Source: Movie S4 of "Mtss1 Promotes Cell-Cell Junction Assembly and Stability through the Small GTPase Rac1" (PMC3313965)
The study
The authors work with Scc9 cells, a human head and neck squamous carcinoma line that grows as epithelial colonies, and ask what the protein Mtss1 (Missing in Metastasis), a member of the IMD family, does at cell-cell contacts. They use over-expression, a mutant form and siRNA depletion, with scattering, wounding and calcium-removal assays.

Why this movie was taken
It follows Mtss1 and actin live in a calcium-switch experiment. Scc9 cells stably expressing Mtss1-GFP were treated with 2 mM EGTA, which chelates calcium, for 20 minutes to take cell-cell junctions apart. They were then washed with complete medium and imaged over the following hour, one image every 5 minutes (13 frames). Two grey-scale panels show the same field: left, Mtss1-GFP; right, mCherry-lifeact, which reports F-actin. In the frames, lifeact signal is seen in only some of the cells. No clock or scale bar is printed, and the scale is not given.

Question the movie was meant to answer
Where are Mtss1-GFP and F-actin in the cells during the hour after EGTA is washed out, does either distribution change, and how do the two compare?

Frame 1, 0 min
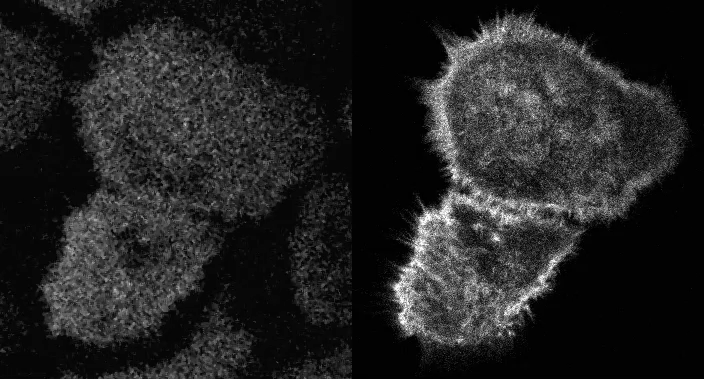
Scc9 carcinoma cells normally hold their colonies together with cadherins, whose extracellular domains need calcium to stay rigid and bind cadherins on the neighbouring cell. Inside each cell, catenins link these adhesions to cortical actin. Mtss1 could act where membrane and actin meet: in other work, its I-BAR domain dimerizes and binds and bends phosphoinositide-rich membrane, while its WH2 motif binds actin monomers. EGTA has disabled the calcium-dependent bonds, and returning calcium lets cadherins engage again, so the movie asks whether Mtss1 joins the contact as it re-forms, and whether actin does so at the same time.

At this starting point the cells have largely separated from most neighbours, although the two lifeact-expressing cells still lie against each other. Mtss1-GFP is spread through their cytoplasm, with no clear enrichment at the shared border or at free edges. F-actin is already organized: it forms a cortical rim with many fine, filopodia-like spikes on free edges, and two ragged bands face each other across the border, with a dark gap between them in places. Those bands are probably the separate cortices of two cells whose junction has come apart, though cadherin is not labelled, so some residual adhesion cannot be excluded. Cortical actin alone, then, is not enough to concentrate Mtss1 visibly.

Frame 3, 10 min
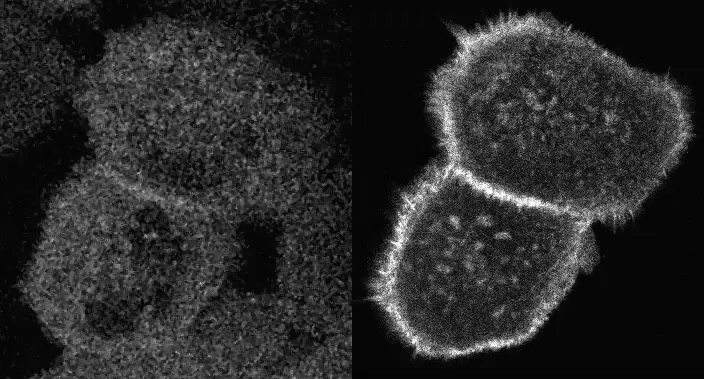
Restored calcium is probably letting cadherins bind across the border again, and the two lifeact-expressing cells are rebuilding their contact. Their separate cortices come together into one F-actin band by 5 min, while one end is still loose, and by 10 min the band is brighter and more complete. Mtss1-GFP now departs from its even cytoplasmic spread: along the same stretch it is already about 40% above the neighbouring cytoplasm at 5 min and about 55% above it at 10 min, most strongly in the half nearer the outer corner.

The lower cell's free edge stays rich in cortical actin and spikes, yet Mtss1 there is only about 10% above cytoplasm, so contact itself, perhaps through cadherin signalling, probably recruits it. Local phosphoinositides are another candidate: in canine kidney epithelium a PI(4,5)P2 reporter also clusters at junctions (PMC10173786). Slight overlap of the two cells could add to the line. Neither protein clearly arrives first: the merged actin band and the Mtss1 line both appear within the first 5 min.

The actin meshwork over the lower cell gives way to a rim and scattered bright spots as it flattens. The cells also spread, probably by actin-driven protrusion, and the lower cell and its neighbours close most of the space between them by 10 min.

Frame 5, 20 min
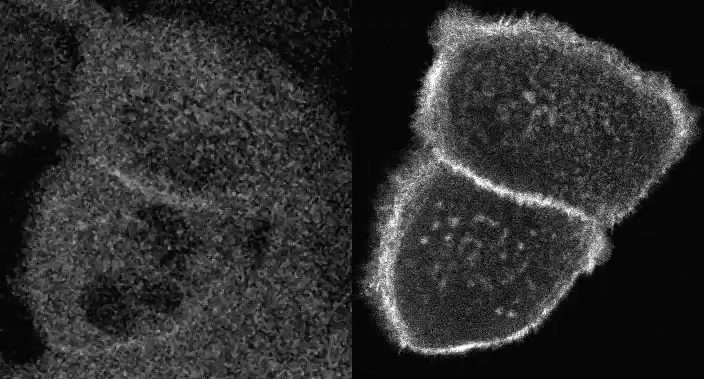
The two cells are consolidating their junction, probably as cadherin clusters spread along the border and tie the two cortices together. Their F-actin band becomes more even from end to end, and the contact lengthens by about 15% as its outer corner moves toward the free side. Mtss1-GFP stays with it at a plateau, about 50% above cytoplasm at both 15 and 20 min; its early bias toward the outer corner evens out, while most of the protein remains cytoplasmic.

The lower cell also seals against its lifeact-negative neighbours, and the gap between them shrinks steadily to a small remnant. Along that side its cortical actin becomes a smooth, thin band with few spikes, and by 15 min an Mtss1 line, hinted at when these cells first touched, is distinct there. At 15 min a third, thin Mtss1 line appears where two lifeact-negative neighbours have just met, fading to a trace by 20 min. Three contacts support recruitment by contact, and the last does not depend on lifeact expression, though membrane overlap could still contribute.

The lower cell's free edge instead broadens into an actin-rich, fringed margin, probably a lamellipodium, still without a clear Mtss1 line, so abundant F-actin is again not sufficient.

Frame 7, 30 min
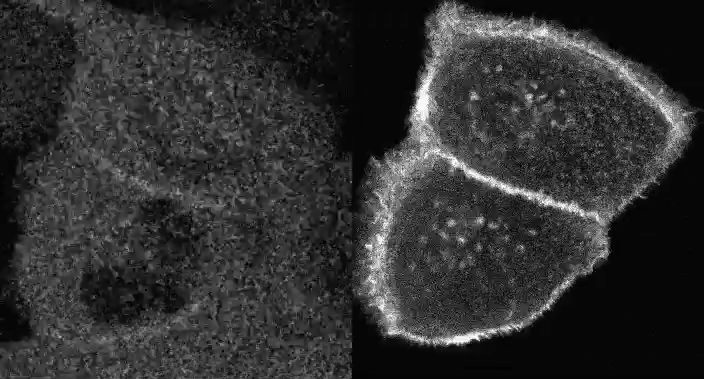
The two cells are now finishing the contact rather than building it. It lengthens by about another tenth, nearly all by 25 min, and its F-actin band becomes evenly bright from end to end, including the inner end that had lagged, while its width and gentle curve hardly change. The cortices are probably packed closely against cadherin clusters; whether actomyosin is pulling the junction taut is not reported here. Mtss1-GFP keeps its line along both halves, still about 40% above cytoplasm, so it is largely maintained, and the steady cytoplasmic signal in the upper cell gives no sign of strong bleaching.

The lower cell also finishes closing the small gap beside its neighbours, and its Mtss1 line on that side persists. Contact does not always give a line, however: where the upper cell abuts lifeact-negative neighbours on its inner side, F-actin is only about half as bright as in the junction and no Mtss1 line is resolved.

The lower cell's outer margin, facing empty space, advances as a wider, spiky actin fringe, especially beside the junction's corner, and still lacks an Mtss1 line. This is the cleanest free-edge comparison, because the upper cell's outer margin faces a dim, low-expressing neighbour and may not be free.

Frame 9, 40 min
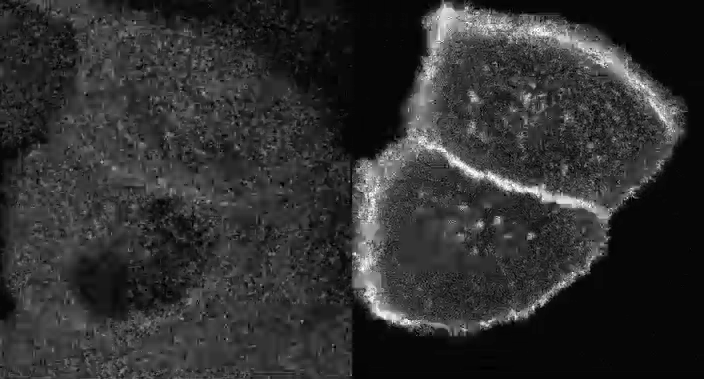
The two cells mainly maintain a junction that is already mature. Between them the F-actin band stays bright and unbroken, and its length grows only slightly at the outer corner, where fringed margins had met, perhaps as cadherin adhesion converts a little more protrusive edge into contact. At the other end, the lower cell's ragged edge smooths into a neater meeting point.

Mtss1-GFP stays on the border: the line is still about 35% above cytoplasm at 35 and 40 min, only a little below its level at 20 min, and the weaker line on the lower cell's other side also remains. Upper-cell cytoplasmic signal is unchanged. Heavier compression smooths the panel and begins to carry over older detail, so the slight drop is not good evidence that Mtss1 leaves while actin stays.

The lower cell meanwhile moves into the empty space: its fringed front advances to the edge of view by 40 min as its opposite border follows. The dim neighbour beside the upper cell does not shift with it, so this is not simply drift of the field. No gap reopens beside its neighbours, so the rebuilt contacts probably hold while the cells move. The advancing front again shows no clear Mtss1 line despite abundant F-actin.

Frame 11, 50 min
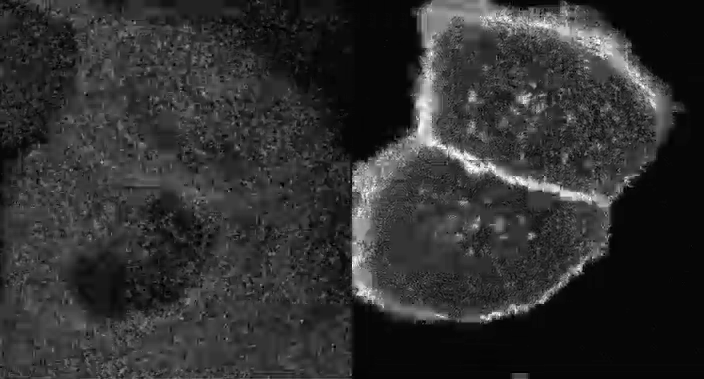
The two cells keep their junction while the outline of the pair goes on shifting. The F-actin band stays continuous and as bright as before; a small kink and local thickening near the outer corner could be uneven tension as the cells pull on it, but compression also coarsens the band there. The lower cell's border with its neighbours moves inward behind its front, which already fills to the edge of view, and the upper cell's far side draws in, yet the pair does not separate. Actual migration is the likely cause, given the earlier movement past a stationary neighbour, although drift of the field can no longer be checked.

The upper cell's outer margin looks broad and soft at 45 min and is a straight, bright F-actin band at 50 min. It was equally narrow and bright at 25–30 min, and it already lay beside the dim, low-expressing neighbour, so this is more probably an existing edge redrawn after compression blur than a new contact tightening. No Mtss1 line was resolved along it earlier.

Mtss1-GFP cannot be followed here: its panel almost exactly repeats the 40 min image, speckle included, while actin moves on. The fading of its line relative to the junction is therefore not evidence that Mtss1 has left.

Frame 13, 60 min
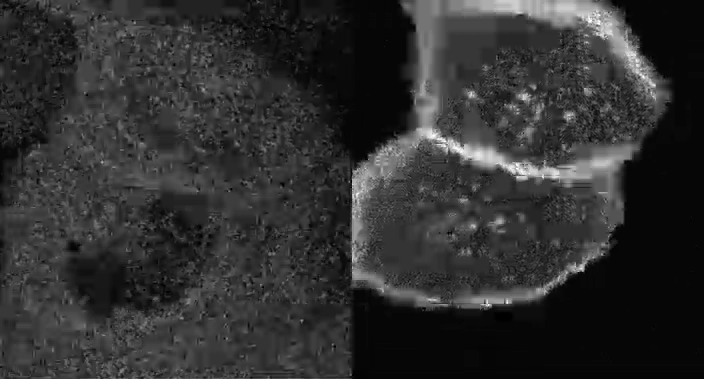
The two cells keep their rebuilt junction but appear to remodel its inner end, where they meet lifeact-negative neighbours. That end of the F-actin band becomes broad and diffuse at 55 min, and by 60 min the meeting point has shifted toward the upper cell, bending the gently curved junction more strongly. The lower cell extends alongside as the upper cell's adjacent margin draws in, possibly through unequal cortical tension and protrusion. Tilting or overlap of the contact could also broaden the band, and compression, heaviest here, makes its width and exact shape unreliable.

The lower cell's neighbour-facing border also moves inward. The upper cell's outer margin stays roughly straight but looks softer and dimmer, as it did at 45 min, which is more likely compression blur than a real loss of actin.

Mtss1-GFP is not being reported in this interval: its panel is still an almost unchanged copy of the 40 min image even where actin moves, so it cannot show whether Mtss1 follows this remodelling. The best evidence remains the earlier one: Mtss1 joins several re-forming contacts within minutes and stays at the main one through 40 min, whereas F-actin marks both contacts and free edges.

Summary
Scc9 cells adhere through calcium-dependent cadherins, which catenins couple to cortical actin. At 0 min, just after EGTA treatment, the two lifeact-expressing cells still touch, but each keeps its own ragged cortex at the border. Mtss1-GFP fills their cytoplasm. With calcium restored, probably through renewed cadherin binding, the two cortices join into one F-actin band by 5 min, which brightens by 10 min and is even from end to end by 25–30 min. Mtss1-GFP is about 40% above cytoplasm along it by 5 min and about 50% above from 10 to 20 min. A second line is distinct by 15 min at the lower cell's contact with lifeact-negative neighbours, and a third appears at 15 min between two such neighbours. Meanwhile the lower cell's spiky free edge broadens into a fringed, actin-rich margin that advances into empty space, reaching the edge of view by 40 min without visible separation from the upper cell. By 60 min the junction bends more. From 45 min the Mtss1-GFP panel repeats an earlier image and no longer reports the protein.

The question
The movie answers for the first 40 min. Mtss1-GFP is mostly cytoplasmic throughout. It has no clear border enrichment at 0 min, appears as a line by 5 min, plateaus at 10–20 min and is still about 35% above cytoplasm at 40 min. F-actin is cortical from the start; its two bands merge into one along the re-forming contact, also by 5 min. The two signals coincide there, but F-actin also fills the free edge, where Mtss1 is at most about 10% above cytoplasm, so actin abundance alone does not place Mtss1. Which arrives first is unresolved at one image per 5 min. Cadherin is unlabelled, membrane overlap could contribute to the line, and the 45–60 min Mtss1 frames, held over by compression, cannot show whether Mtss1 stays.

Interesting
First, bright lifeact spots stand out inside both cells by 5 min and persist. They could be actin on endosomes, perhaps recycling cadherin, or dorsal or ventral actin structures. That they are present is fairly certain; their identity is a guess. Endosome and internalized-cadherin labels with z-stacks would test it.

Second, contacts differ. Mtss1 is stronger over the outer half of the main junction at 5–10 min and then evens out, while the upper cell's border with lifeact-negative neighbours, whose F-actin is about half as bright, shows no line after they meet. Mtss1 may need strong adhesion or curved, protrusive membrane; in canine kidney cells it sits in actin-rich protrusions at adherens junctions (PMC10173786). Confidence is low. A membrane marker, E-cadherin label and ratio imaging in z would separate these, and an I-BAR mutant would test membrane binding.

Third, parts of the lower cell's interior lack Mtss1-GFP: one is visible at 0 min and a second is clear by 10 min, while lifeact signal there is not matchingly reduced. Nuclear exclusion, revealed as the cell flattens, is plausible; fluid vacuoles should exclude both probes. Confidence is moderate. A DNA dye would decide, and blocking nuclear export would test active exclusion.

